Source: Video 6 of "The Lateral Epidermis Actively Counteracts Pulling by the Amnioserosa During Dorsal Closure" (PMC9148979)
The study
The authors examine dorsal closure in living Drosophila embryos, the stage at which the opening on the back of the embryo is closed. Two epithelia meet there: the amnioserosa, a sheet of flat (squamous) cells on the dorsal side, and the lateral epidermis, a sheet of columnar cells. They use imaging, laser cuts and light-induced cell contraction to ask how each tissue contributes.

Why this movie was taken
It is part of a search for cytoskeletal changes in the two tissues. The embryo expresses alpha-Tubulin-GFP, which reports microtubules (single channel, grey); no treatment is described. The single panel is a maximum intensity projection of confocal sections 1 µm apart, taken with a 63x objective. There is one frame every 5 min; the printed clock runs from 0 to 110 min, with 0 min being the first frame of the recording. Scale bar 10 µm. The frames do not label the tissues; by cell shape, the amnioserosa appears to be at the top and the epidermis below.

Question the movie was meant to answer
How do the amount and arrangement of microtubules in each tissue behave over time during dorsal closure?

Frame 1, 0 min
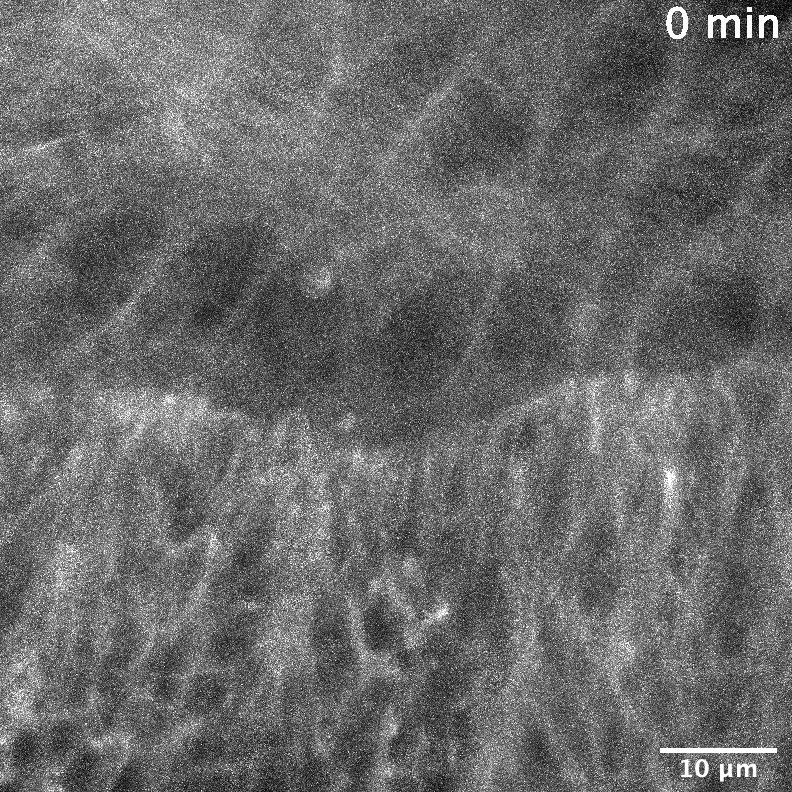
Dorsal closure brings two mechanically coupled epithelia together. The amnioserosa covers the embryo's back as a sheet of thin squamous cells, and the lateral epidermis, seen below it, advances over it toward the dorsal midline. Other work attributes most of the dorsal movement to amnioserosa contraction (PMC5339884), while an actomyosin cable along the epidermal leading edge adds tension and epidermal cells elongate dorsoventrally. In leading-edge epidermal cells, microtubules form apical dorsoventral bundles that are needed for the opposing edges to seam later (PMC5851697). Alpha-Tubulin-GFP lets the movie test whether either tissue changes the amount or arrangement of its microtubules as closure proceeds.

At this first time point the tissues are still far from sealing, with amnioserosa filling the upper half of the field. The front epidermal cells are already stretched toward it, with tubulin streaks running largely dorsoventrally to the leading edge; about 25 µm farther ventrally the alignment is weak and rounded cell outlines dominate. That edge is scalloped rather than taut, suggesting uneven pulling or an immature cable. The amnioserosa shows weaker, diffuse tubulin, rounded tubulin-poor areas that are probably nuclei, and a few long oblique bundles, perhaps like those that run along amnioserosa junctions (PMC11234378). Its dimness need not mean fewer microtubules per volume, because a maximum projection keeps only the brightest plane and the epidermal cells are taller.

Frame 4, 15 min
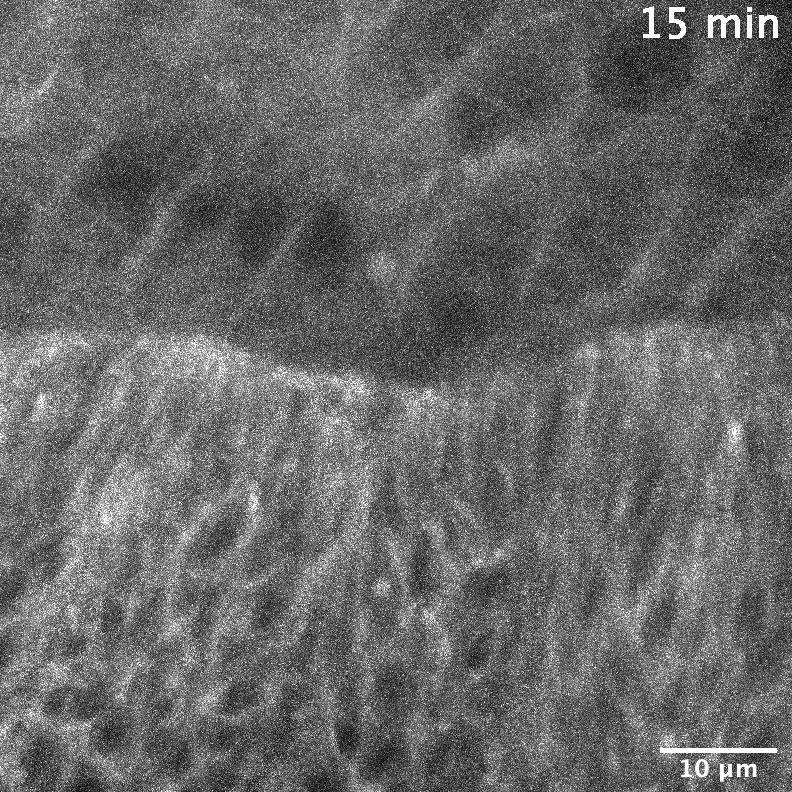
The epidermis probably gains a little ground over the amnioserosa, but by less than its roughly 4-5 µm dorsal shift suggests. Most of that shift comes in the first 5 min, together with a sideways slide that carries landmarks in both tissues, so embryo movement or drift explains much of it. The amnioserosa next to the front moves about 3-4 µm in the same time, so the edge gains only about 1 µm on it. A rounded tubulin-rich body in the amnioserosa moves less than the sheet around it and is a poor ruler.

The epidermal cells near the front travel as a coherent sheet: tubulin structures behind the edge keep roughly their distance from it, giving no clear sign of further elongation. Their microtubules remain dorsoventrally aligned. The leading edge has lost some fine scallops, consistent with rising cable tension, although its broad central bay persists and actomyosin is not labelled here.

The amnioserosa keeps its oblique bundles and weaker signal. Front epidermal tubulin brightens slightly relative to it on one flank and in the bay, but not on the other flank, so this is not yet a convincing change in microtubule amount.

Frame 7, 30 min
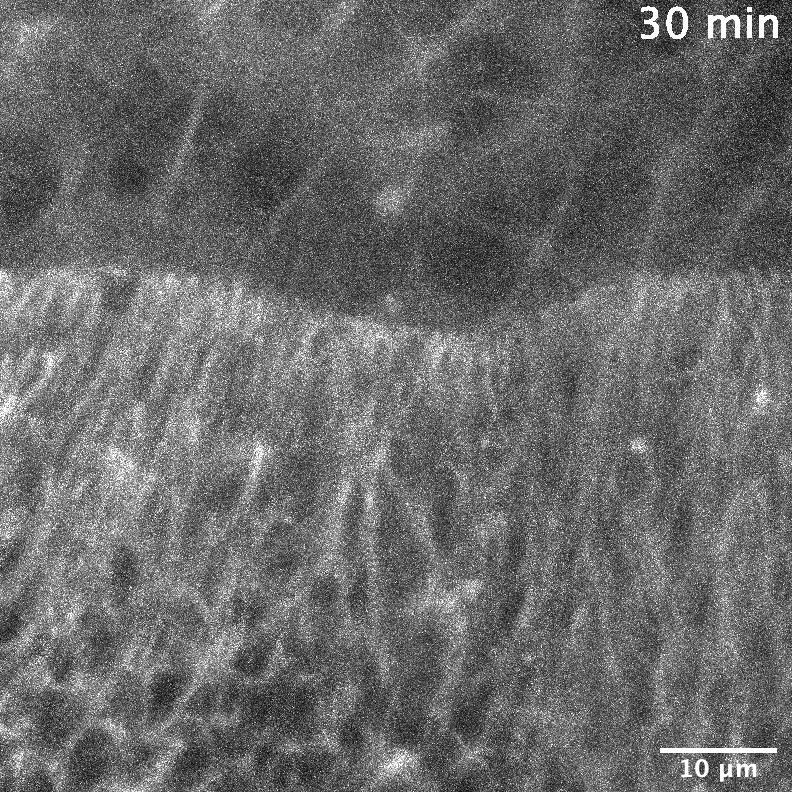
The front rows of the epidermis now probably begin to lengthen toward the midline, carrying their microtubule arrays with them and brightening relative to the amnioserosa. The leading edge shifts about 5 µm dorsally, while epidermal tissue behind it moves only about 4 µm, so the strip between grows by roughly 1 µm.

Little of the advance is gained over the amnioserosa. Most displacement comes in the last 5 min, when the amnioserosa moves dorsally too, and the edge gains only about 0.5 µm on it. Shared tissue or embryo movement therefore dominates.

Near the front, epidermal microtubules appear as finer, more parallel streaks, and their alignment is about half as strong again as at the start, as expected if narrowing cells confine and align them. Tubulin at the front reaches about 1.6 times the adjacent amnioserosa signal, up from 1.4 at 0 min, and rises on both flanks and in the bay. More microtubules, or the same number packed into narrower, taller cells, would both produce this. The edge becomes smoother, but its bay stays about 5 µm deep, so any cable tension has not straightened it. The amnioserosa retains its oblique bundles, without convincing loss or gain of tubulin.

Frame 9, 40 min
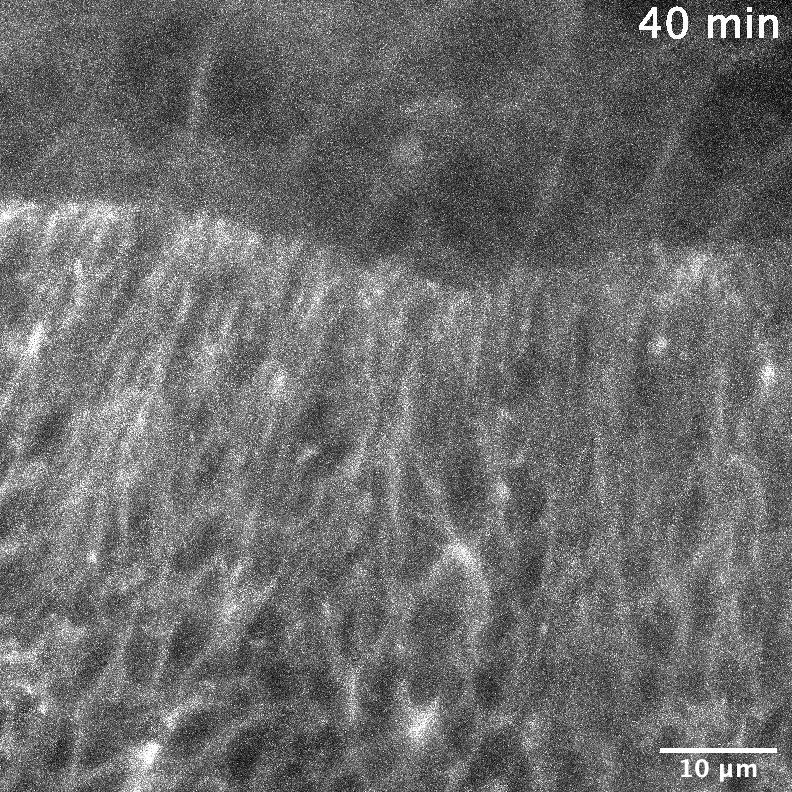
The two epithelia still move dorsally largely as one coupled sheet, but unevenly along the front. The leading edge moves about 5-6 µm on one flank, nearly 4 µm in the bay and only 2-3 µm on the other flank, so the front now tilts. Most of this happens in the last 5 min. The amnioserosa's rounded body moves about 4 µm, as does the sheet around it, so the epidermis gains little or nothing on it. Local pulling differences could tilt the front, but so could embryo rotation.

Epidermal elongation probably continues slowly. Single tubulin-rich spots move by quite different amounts, one apparently overtaking the nearby edge by several micrometres, so they are poor rulers; but the tissue 20-30 µm behind the front lags the edge by roughly another 1 µm. On the leading flank, microtubule streaks become clearer and more continuous farther behind the edge, suggesting alignment spreading ventrally as cells there stretch, although a different depth coming into view could add to it.

The amnioserosa's central oblique bundles look fainter while others persist. With tissue shifting through focus, this does not establish microtubule loss.

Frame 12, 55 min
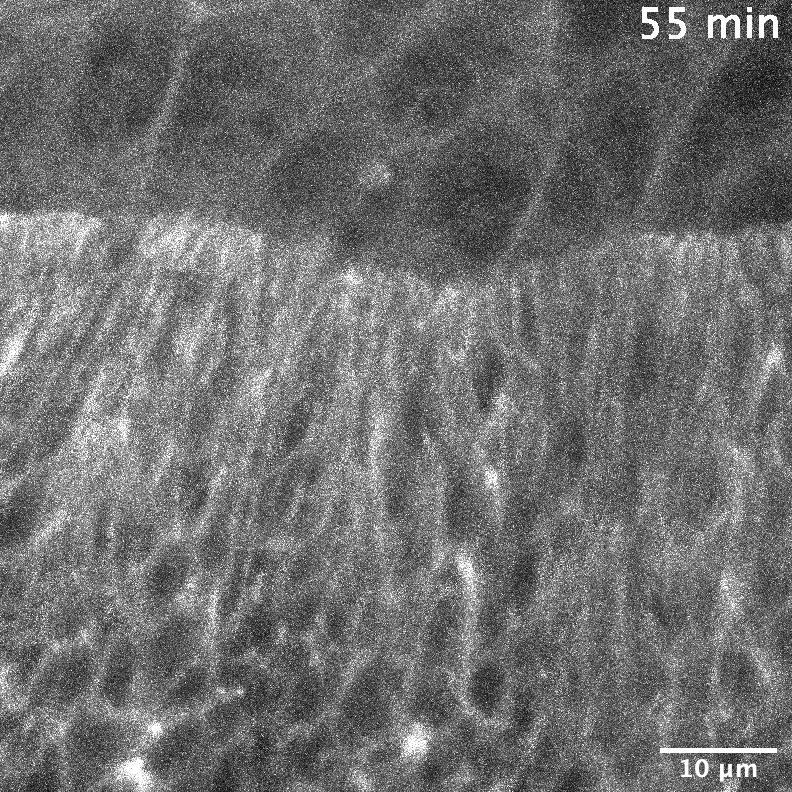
The coupled sheets recoil and recover, and the epidermis gains about 1 µm on the amnioserosa although its own front makes no net advance. The leading edge drops about 2-3 µm ventrally on one flank and in the bay in the first 5 min, somewhat less on the other, then moves back dorsally over the next 10. It ends about 1 µm behind its start on one flank and 1 µm ahead on the other, so most of the tilt I described has gone. Because the amnioserosa falls and only partly recovers too, embryo movement or a brief shift in the balance of pulling is the likely cause of the recoil. The amnioserosa strip beside the front ends about 1 µm narrower, a small sign of closure within the tissue.

Epidermal microtubules remain dorsoventrally aligned, increasingly so 25-35 µm behind the front, and an arched bundle there becomes straighter, consistent with cell stretching or narrowing. Tubulin forms a patchy, dense rim along one flank of the front, though this was partly present before; at about 1.6 times the amnioserosa signal it holds its earlier gain.

The amnioserosa's central oblique bundles are distinct again, so their earlier fading was probably a focus effect. Its rounded tubulin-poor areas, probably nuclei, are also clearer.

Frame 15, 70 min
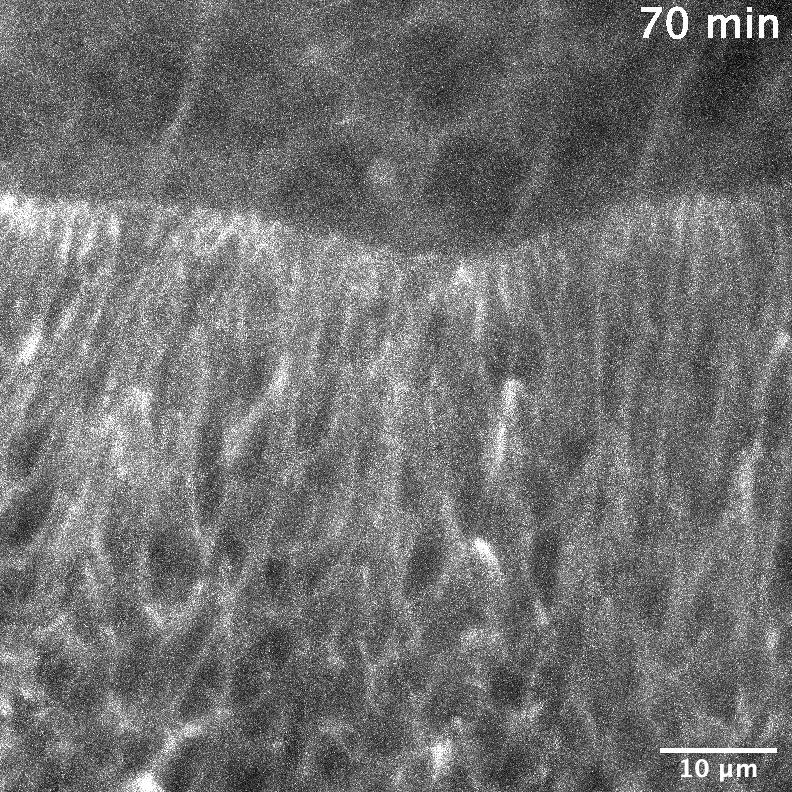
The epidermis now gives the best evidence so far of real closure. At first, both tissues ride dorsally together by 2-3 µm over most of the front, as coupled sheets would. In the last 5 min the amnioserosa's rounded body, a nearby probable nucleus and the sheet around them drop back by about 1 µm while the bay's edge almost holds its place. Over the whole interval the edge gains 1-1.5 µm on the amnioserosa, so the strip next to the front has probably narrowed, through cell contraction or by sliding under the epidermis. The body closes by about 2 µm, but the nucleus ends scarcely closer to the edge, so the body probably also moves within or over the sheet.

The bay becomes a smooth arc but stays about 5 µm deep, consistent with edge tension that evens local irregularities without straightening the front.

Epidermal microtubules stay dorsoventrally aligned, and tubulin at the front keeps its gain over the amnioserosa, at about 1.6 times its signal. The arched bundle bends again and then appears shorter, so its earlier straightening was not lasting evidence of stretching. Some amnioserosa bundles fade again, probably through focus; its tubulin level shows no convincing change.

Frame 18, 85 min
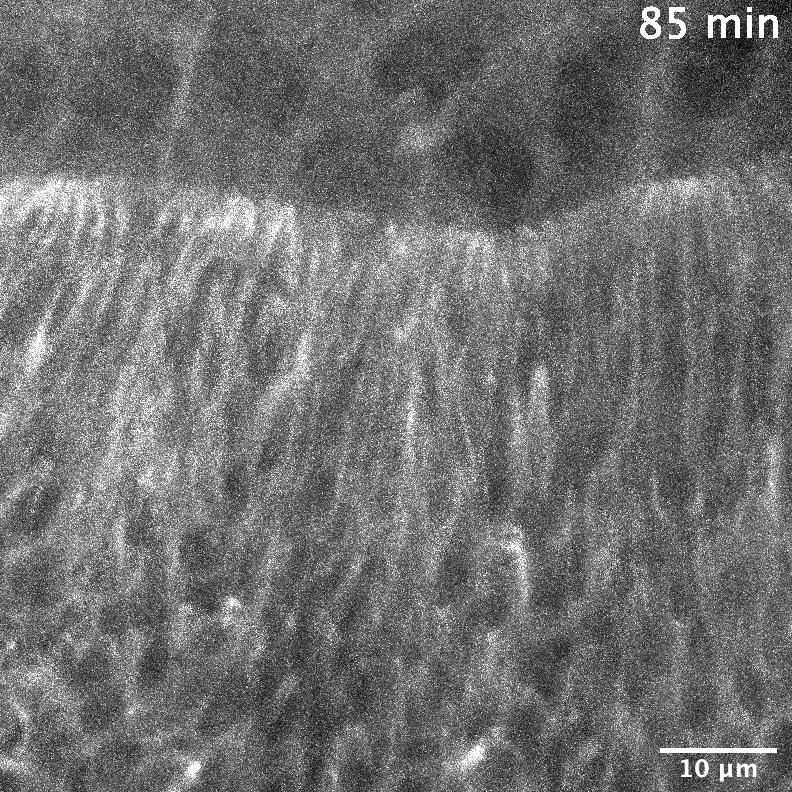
The epidermis and amnioserosa again move mostly as one coupled sheet, so this interval adds little proof of closure. The front holds nearly still for 5 min, then shifts about 2 µm dorsally over the next 10, with a sideways slide of both tissues at the end. In that slide the amnioserosa's rounded body jumps about 4 µm, twice as far as the probable nucleus beside it, and ends farther from the edge while the nucleus ends slightly closer. The body therefore moves within or over the sheet and cannot measure closure; it might be a vesicle, cell debris or a migrating cell. The sheet itself yields perhaps 0.5-1 µm to the edge.

Epidermal cells on one flank show dense, short tubulin bundles at the front, more distinct than before. Microtubules might be gathering where cells will later meet the opposite side, but the rim is barely brighter relative to the amnioserosa than 15 min earlier, and such a patchy rim appeared before. Farther ventrally, streaks partly replace rounded cell outlines, suggesting alignment spreading backward. Amnioserosa microtubules show no convincing change.

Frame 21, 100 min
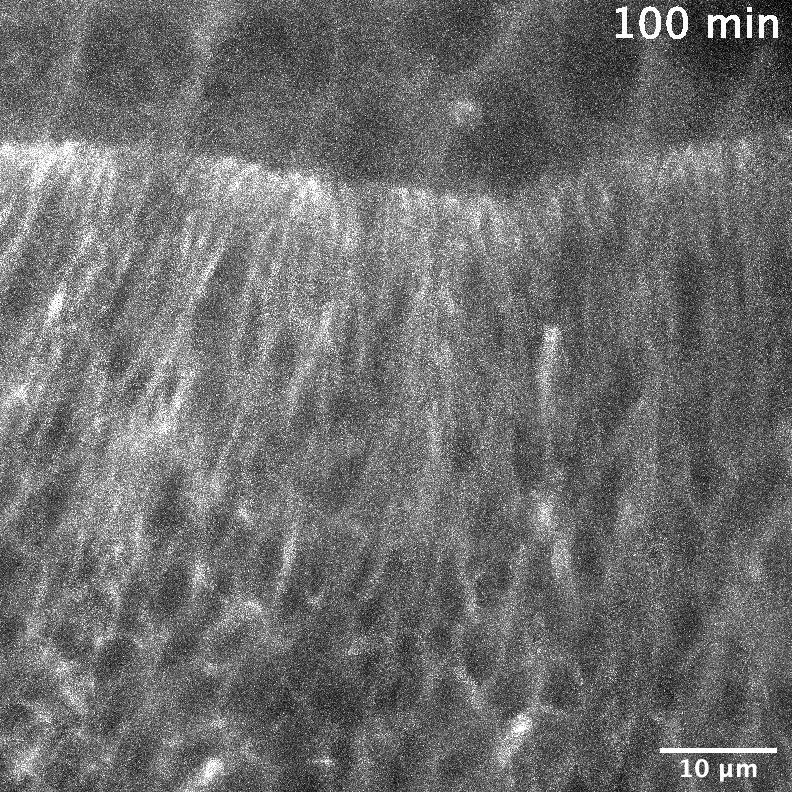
The epidermis advances on a broad front and probably stretches behind it. The leading edge moves dorsally by about 3 µm along both flanks and in the bay, one flank going first and the other catching up in the last 5 min. The bay keeps its depth. Tubulin streaks nearer the front move 3-4 µm, but two bright bodies far ventrally move only about 0 and 2.5 µm, and the tissue around 30 µm behind the edge lags it by more than 1 µm, as expected if cells between them lengthen. Such bodies may also lie in another layer.

The amnioserosa moves dorsally by about 2.5-3 µm, nearly keeping pace, so little new closure is shown. Its rounded body goes on sliding sideways past the probable nucleus beside the bay.

On the leading flank, epidermal microtubules form longer, more parallel streaks, consistent with elongation, while rounded outlines persist farther ventrally. The patchy tubulin rim remains about 1.6 times as bright as the adjacent amnioserosa, whereas tubulin farther back dims slightly relative to it, leaving the signal more concentrated at the front. Focus could contribute. The amnioserosa's oblique bundle sharpens and fades within minutes, probably through focus, without convincing change in amount.

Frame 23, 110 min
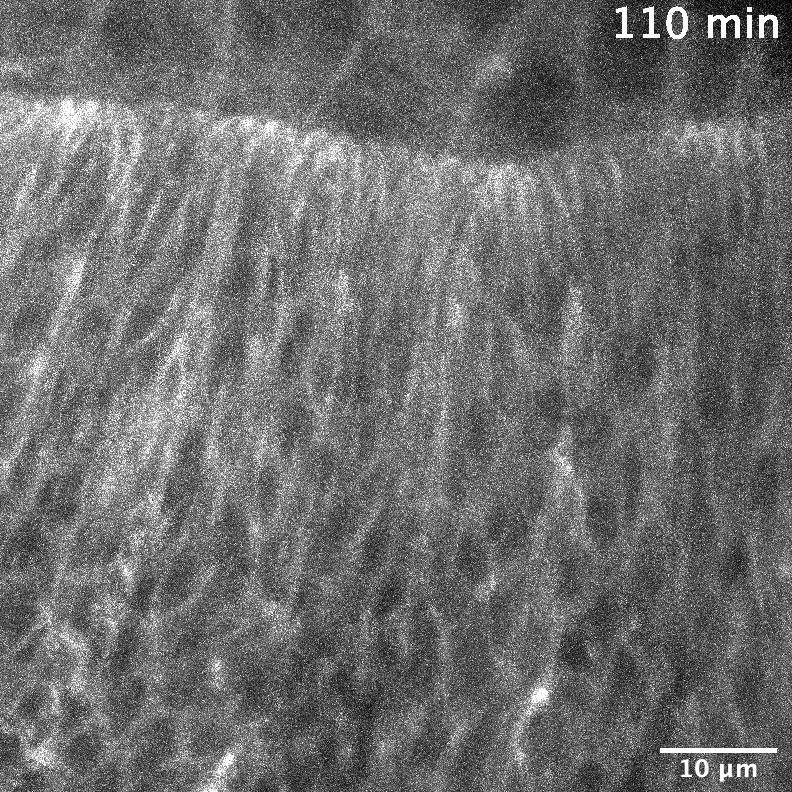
The epidermis and amnioserosa again ride dorsally as a coupled sheet, with the front advancing unevenly. One flank moves nearly 4 µm, mostly in the first 5 min; the bay moves over 2 µm steadily, and the other flank about 2 µm, mostly afterwards. The amnioserosa cell beside the bay keeps ahead of the edge, its probable nucleus moving about 4 µm, while the wider amnioserosa sheet moves about 3 µm. The epidermis therefore gains little on it here.

Epidermal stretching is not uniform: a tubulin-rich spot midway back moves nearly 5 µm, more than the edge ahead or the bodies behind it. Microtubule streaks on the leading flank look more continuous and reach farther ventrally, and 25-35 µm behind the front the array is now aligned about as strongly as just behind the edge, consistent with stretch and alignment having spread back through the sheet.

By the recording's end the epidermis keeps its dorsoventral array and patchy tubulin rim, still about 1.6 times the adjacent amnioserosa signal against 1.4 at 0 min, and the amnioserosa keeps its sparser network without a clear change. No opposing epidermis or zipping is visible.

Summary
Dorsal closure couples a contracting amnioserosa to an advancing epidermis. Other work attributes the dorsal movement mainly to amnioserosa contraction (PMC5339884), with a leading-edge actomyosin cable adding tension; neither is labelled here. From 0 to 110 min the epidermal front moved about 22-25 µm dorsally, but most of this was shared with the amnioserosa, so tissue or embryo movement contributed heavily. Progress was uneven: the front tilted by 40 min, recoiled and recovered by 55 min, and advanced broadly by 100 min. Relative to the amnioserosa beside it, the edge gained about 5-6 µm in all, most clearly between 40 and 70 min, which is modest real closure. The epidermis stretched behind its front: tissue about 30 µm ventral fell roughly 9 µm behind the edge, although a curved embryo turning under the lens could add to this. The edge lost some fine scallops by 30 min but kept a broad bay. Epidermal microtubules became finer, more parallel and aligned farther back. No opposing epidermis or zipping appeared.

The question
The movie answers largely for arrangement and partly for amount. Epidermal microtubules run dorsoventrally near the front from 0 min and become about half as strongly aligned again by 30 min. Alignment then spreads ventrally: 25-35 µm behind the front it roughly triples, from weak at 0 min to as strong as at the front by 110 min. The amnioserosa keeps a sparser network of oblique bundles that come and go, probably with focus, and shows no trend in alignment. Epidermal tubulin rises relative to the amnioserosa: the front 4 µm goes from about 1.4 to 1.6 times the adjacent amnioserosa signal in the first 30 min, on both flanks and in the bay, and stays there. Farther back the ratio rises from about 1.3 to 1.4 by 30-60 min, then partly falls. Amnioserosa tubulin next to the front stays within about 10% of its starting level overall. Noise gives no sign that display gain changed, and bleaching alone would not brighten one tissue. The detector's dark level is unknown, so the true ratios may differ, and narrower, taller cells could pack more tubulin into view without making more microtubules. It is one embryo.

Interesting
1. The deepest part of the bay stays close to what is probably the same amnioserosa nucleus, from 30 to 110 min, as both slide sideways. That cell, or its attachment, might locally resist the epidermis, or neighbouring epidermal cells might pull less. The association is fairly clear, its cause a guess. Membrane and myosin markers, with laser cuts at the bay and flanks, would test it.

2. Tubulin rises at the front while the alignment of the array spreads back through the stretching epidermis. Microtubules might stiffen cells that are being pulled, might gather for protrusions and later zipping, or might simply be packed and aligned as cells narrow. I have moderate confidence in the gain, low in its function. Unprojected stacks with membrane and EB1 markers, giving tubulin per cell volume, could separate these, followed by local microtubule disruption.

3. A rounded tubulin-rich body in the amnioserosa slides several micrometres past neighbouring nuclei between 80 and 95 min, so it is not fixed in the sheet. Other isolated bodies and an arched bundle lie well behind the epidermal front. The first might be cell debris, a vesicle or a migrating cell; the others could belong to sensory organs, neurons or another underlying tissue. I am unsure of their identity; cell-type markers with depth-resolved imaging would settle it.

